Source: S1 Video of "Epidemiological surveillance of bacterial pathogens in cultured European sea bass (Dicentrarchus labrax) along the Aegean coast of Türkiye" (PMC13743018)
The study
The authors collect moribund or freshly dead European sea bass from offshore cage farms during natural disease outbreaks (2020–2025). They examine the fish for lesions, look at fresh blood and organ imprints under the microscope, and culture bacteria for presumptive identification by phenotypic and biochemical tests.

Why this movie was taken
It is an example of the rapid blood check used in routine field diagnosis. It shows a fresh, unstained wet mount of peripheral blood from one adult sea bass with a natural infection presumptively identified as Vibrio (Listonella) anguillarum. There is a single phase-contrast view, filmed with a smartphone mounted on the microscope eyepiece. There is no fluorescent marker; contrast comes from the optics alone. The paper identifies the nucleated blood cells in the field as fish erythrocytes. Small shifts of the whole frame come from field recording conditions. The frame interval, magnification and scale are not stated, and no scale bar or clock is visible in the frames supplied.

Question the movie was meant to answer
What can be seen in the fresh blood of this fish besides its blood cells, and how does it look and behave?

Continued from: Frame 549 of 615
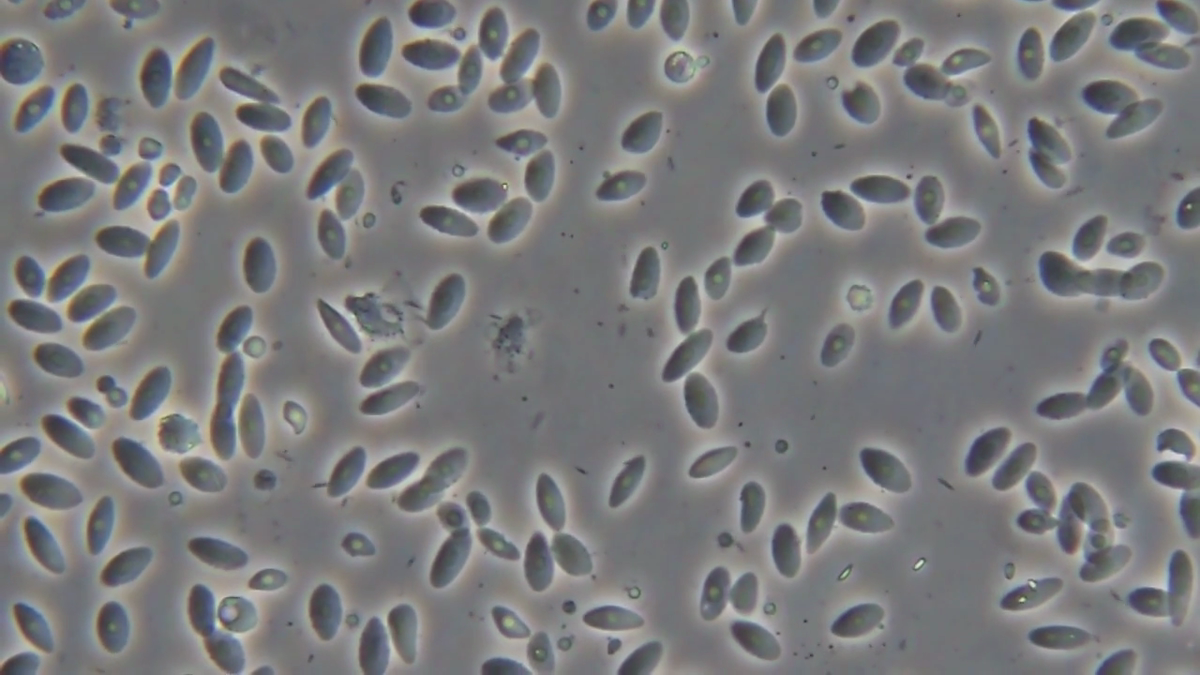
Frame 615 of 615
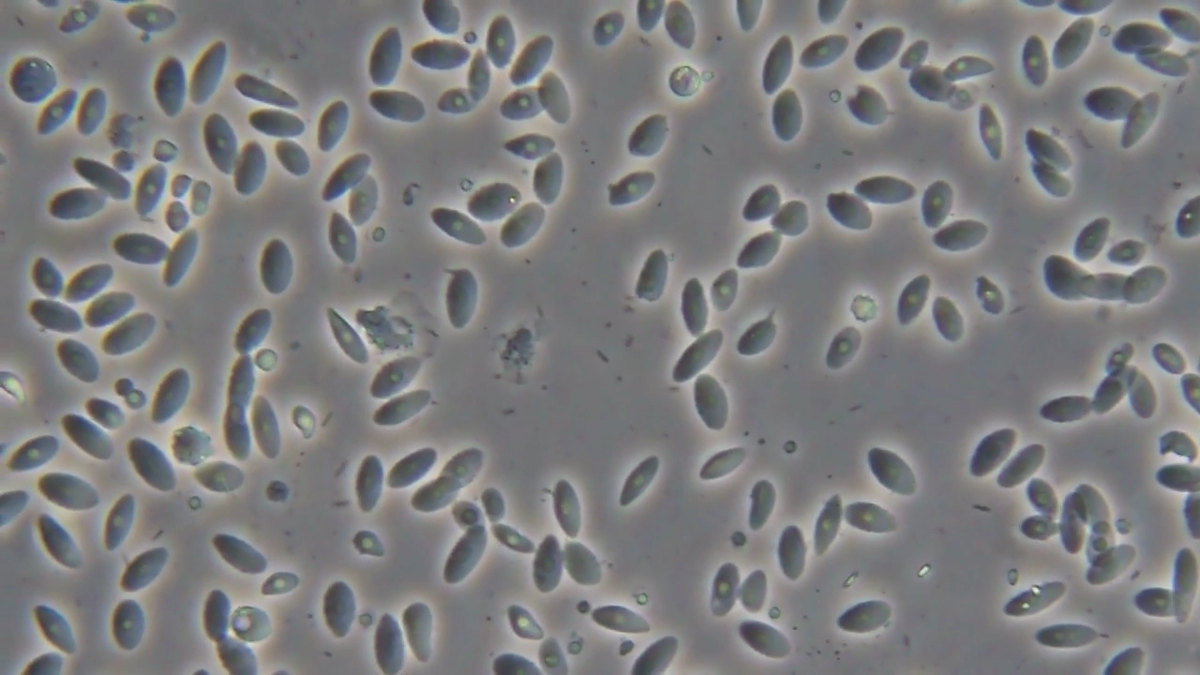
Motile rods are still swapping contacts with the red cells as the movie ends. The fine tail on the erythrocyte below the ragged granular mass is gone, and that cell has pivoted from tilted to nearly upright, so a leaving rod or weak flow may have turned it. The erythrocyte just beyond the mass loses the projection at its lower end and finishes with a small cap at its upper tip, probably a newly arrived rod. On the left, a rod briefly tips one erythrocyte in a cluster that keeps its spacing, while others come and go in the plasma nearby.

The spiky erythrocyte keeps its spike, the possible leukocyte captures nothing visibly, and no erythrocyte visibly lyses. Overall, this blood carries many short rods, at least some very probably swimming, whose contacts with red cells are mostly brief. That fits vibriosis, but motility and shape alone cannot identify *V. anguillarum*; culture and biochemical tests must support that.

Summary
Blood from this diseased sea bass carries mostly nucleated erythrocytes, and many short rods share the plasma with them. At least some rods swim. One goes out and back by frame 13, covering about one erythrocyte length in eight frames while nearby specks stay put. One appears to push a speck at frames 81–85. Another turns past a possible leukocyte and runs straight by 247–251. Rods often meet red cells, but the contacts are mostly brief: a tail at 251 comes away as a free rod by 255, and one rod shuttles between two erythrocytes through frames 157–209. Many erythrocytes also turn slowly all through the movie, some by 45 to 75 degrees, probably through weak flow or knocks. One erythrocyte keeps its main spike from start to finish. No erythrocyte visibly lyses and no rod is visibly captured. More rods are seen late, but a rough count of moving bodies shows no clear rise in the area visible throughout, so the wider view after frame 265 probably explains this. The frame interval is unknown, so I give no speeds per second.

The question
The movie largely answers what is there and how it behaves. Besides blood cells, the plasma contains many short dark rods, roughly a quarter of an erythrocyte long, with specks, ragged granular masses and a few bright particles that keep their tilt. The rods travel along their own axes, reverse, turn at cell surfaces and pass in and out of focus, independently of neighbouring cells, which indicates motile bacteria. Frames 1–13, 149–209, 229–265 and 265–327 show this best, and frame 615 shows rods still present. Many specks may be debris, Brownian particles or non-swimming cells. No flagellum is resolved. The appearance and behaviour fit *Vibrio anguillarum*, a curved rod with a single polar flagellum (PMC4572688), but cannot identify it or exclude bacteria introduced after death or during sampling.

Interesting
First, rods touch erythrocytes repeatedly, sometimes the same cell several times, but rarely stay, and the cells remain intact. Contact may be mostly accidental, with surfaces turning the rods back, and any iron gain relying on secreted factors (a guess; haemolysins that release haem are known in this species, PMC5524678). I am moderately sure of brief contact. High-speed tracking of dwell times, comparing the isolate with a non-motile mutant and adding a haemoglobin-release assay, would test this.

Second, not every body behaves like a swimmer. A tail on the upright central erythrocyte, present by frames 321–351, separates by about 361–371, drifts just below the cell and clumps with a small particle instead of swimming away. It could be a non-motile or dying bacterium, or debris. My confidence is low. Membrane, DNA and viability stains, with time-lapse in fresh sea bass plasma, would distinguish these. Frames 77–85, which might suggest a dividing pair, instead show a rod meeting a separate speck.

Third, the scalloped, granular cell seen from about frame 149 to the end takes up no rod visibly, even when one passes just above it at about 237–241. It could be an inactive or dying leukocyte, a damaged erythrocyte, or a cell the bacteria evade. Confidence in its identity is low. Giemsa and viability staining, then a phagocytosis assay with labelled isolate, would test this.

